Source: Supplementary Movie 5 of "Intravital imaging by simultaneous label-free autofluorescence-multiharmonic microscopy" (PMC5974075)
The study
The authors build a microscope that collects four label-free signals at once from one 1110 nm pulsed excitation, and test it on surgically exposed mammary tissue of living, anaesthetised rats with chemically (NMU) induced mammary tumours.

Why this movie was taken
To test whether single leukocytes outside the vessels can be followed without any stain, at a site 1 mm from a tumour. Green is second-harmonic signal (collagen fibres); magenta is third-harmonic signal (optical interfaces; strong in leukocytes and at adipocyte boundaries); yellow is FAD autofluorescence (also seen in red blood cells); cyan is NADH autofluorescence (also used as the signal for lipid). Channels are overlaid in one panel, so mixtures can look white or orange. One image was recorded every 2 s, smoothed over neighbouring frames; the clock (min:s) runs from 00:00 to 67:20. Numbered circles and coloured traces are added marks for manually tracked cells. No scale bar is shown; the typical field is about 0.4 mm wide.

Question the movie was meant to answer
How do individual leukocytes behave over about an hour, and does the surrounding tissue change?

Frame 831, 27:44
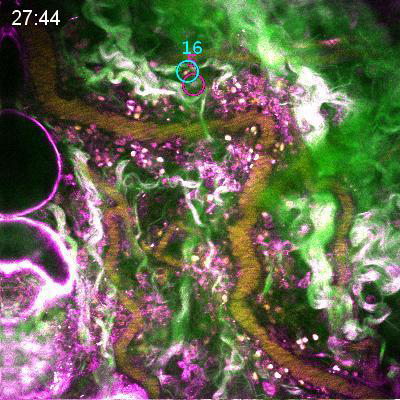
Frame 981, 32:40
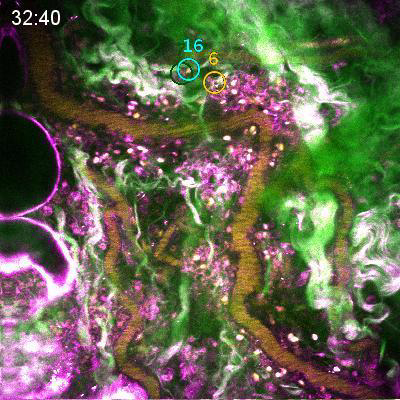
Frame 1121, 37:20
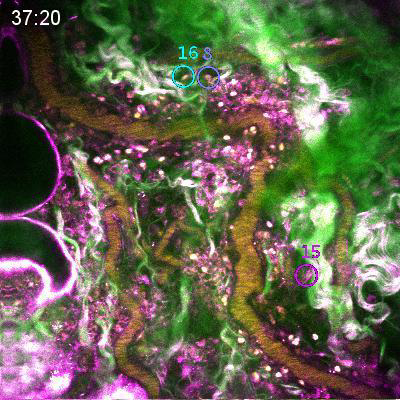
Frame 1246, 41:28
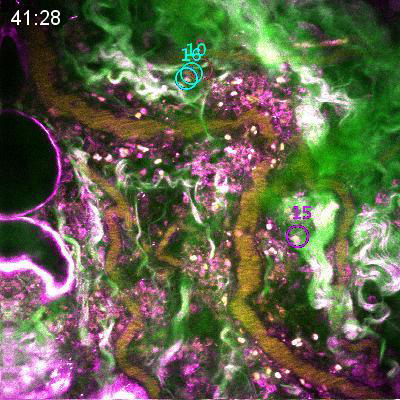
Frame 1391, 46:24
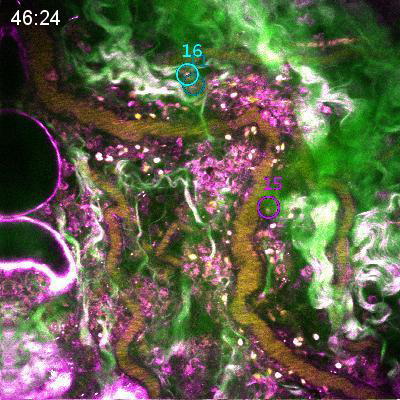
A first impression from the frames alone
Collagen recedes beside a swarm-like pack while distant collagen persists. The frames show bright collagen beside the outer pack shrinking as the pack thickens, and curled fibres inside the bend largely disappearing, while bundles farther away broadly persist. In other tissues neutrophil swarms are known to rearrange matrix into collagen-poor centres. If that is happening here, a stain-free recording captures both the cells and the matrix they displace near a tumour. Mechanism is inference: pushing, digestion or local tilt.

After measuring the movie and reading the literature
Collagen signal fades around two immune-cell packs
In one recording near a rat breast tumour, collagen signal faded within about an hour around the two main immune-cell packs while distant collagen stayed; the authors already plotted this for one pack, most smaller packs did not show it, and a single image plane cannot tell removal from fibres slipping out of view.

No test here can decide cause. There is no depth stack over time, no separate second-harmonic channel, no inhibitor and no second animal, and one ordering test came out against simple replacement by cells: at the outer border collagen signal was half lost at 37 min, before leukocyte signal in the same pixels half rose at 51 min. Bright green hides the cell index, so this order is not secure.

What is seen is sound. In living rat mammary tissue two main leukocyte packs thicken on either side of a vessel bend. Displayed green at initially bright collagen fell from 236 to 166 beside the outer pack and from 190 to 129 in the inner curls, leaving about 40% of the bright area, while distant bundles changed by a few percent. With the adipocyte side excluded, retained signal rose from 0.73 within 5 px of packs to 0.94 at 10-20 px and 0.96-0.98 farther out; none of 500 shifted masks matched the relation. Fading began before the cited frames: the inner hook lost a third of its bright pixels by 7 min.

It is not a rule for every cluster. Only 4 of 13 measurable leukocyte-rich patches had clear median loss, one of them while leukocyte signal fell, and of 4 strongly growing patches 2 showed strong loss. I therefore claim it for the two named packs in one recording.

The fibres fade where they stand. Surviving structures moved at most about 1.4 px, lost green is not balanced by nearby gain, and all display channels drop together. In the inner pack cells rise first (30 versus 39 min). Bleaching, global drift and overlays are excluded as the whole cause by stable distant collagen and the unsmoothed Movie 4. Local lifting or tilt is not: Movie 3 shows that a view change can mimic 73-78% loss. I put local reorganisation with cells taking the fibres' place at about 55%, and pure vertical displacement at about 35%. Digestion is untested.

The finding is already in print. Fig. 4 outlines the inner pack as collagen rearrangement and plots its clearance against leukocyte accumulation, and the text says the fibres were reorganised or degraded. Supplementary Figs. 6 and 7 add no collagen time course. The nearest other opened paper shows swarming neutrophils moving existing matrix in mouse wounds. What is left is a measurement of the outer border in a single, saturated, colour-mixed plane.

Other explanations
1. Local vertical displacement or tilt with collagen intact: about 35% as the main cause. For: fading in place; all channels fall; outer loss precedes visible cell filling; a residual curly fibre emerges as the bundle dims; a view change in Movie 3 gives 73-78% apparent loss. Against: loss follows the two packs, not a field-wide slope; distant bundles keep their pattern.
2. Shadowing by cells above the plane: about 5%. For: vessel yellow at the bend falls 33 to 28, upper vertical segment 17 to -5 (contaminated index), other vessels stable. Against: bright single cells stay bright and texture is replaced.
3. Sideways pushing: little support at the outer border (about 1 px), although the wavy fibre west of C1 becomes more distinct (p95 147 to 170).
4. Enzymatic digestion versus reorganisation: untested.
5. Bleaching, global drift, display scaling, overlays as the whole cause: rejected by distant collagen and Movie 4.

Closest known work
Nearest, opened: PMC5974075 (the source): same recording, same effect, plotted for the inner pack, mechanism left open. Left as new: the outer border, the distance gradient, fading in place, and the reverse order at the outer border, all n = 1 recording.
PMC8986538 (opened by passages): swarming neutrophils transport pre-existing matrix into mouse organ wounds within 24 h, independent of protein synthesis or degranulation. Same: swarms move matrix. Differs: labelled surface matrix distinct from second-harmonic frames, long range.
PMC3879961 (tried as Lämmermann 2013; not in the open collection, a check, not opened): recalled as reporting collagen rearrangement in swarm centres; a lead, not a test.
PMC9038224, PMC10777075 (opened by passages): swarming in collagen-imaged mouse skin; returned passages do not describe clearance.
PMC7372224 (opened by passages): dense clusters further disrupt tissue architecture, zebrafish.
PMC8298094 (opened by passages): zebrafish swarms; no collagen clearance returned.

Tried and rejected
General claim that every growing pack clears collagen: rejected, 2 of 4. Magenta excess as leukocyte measure: noisy, replaced by pink-pixel density, which is itself blind where green is bright. First distance test included adipocyte edges, redone without that side. Threshold front on the upper line jumps between fibres. Cells-then-loss lag: weak, and reversed at the outer border. Movie 3 failed as a control (view change). Pure second harmonic cannot be recovered from three display channels. Searches found no second label-free recording of this.

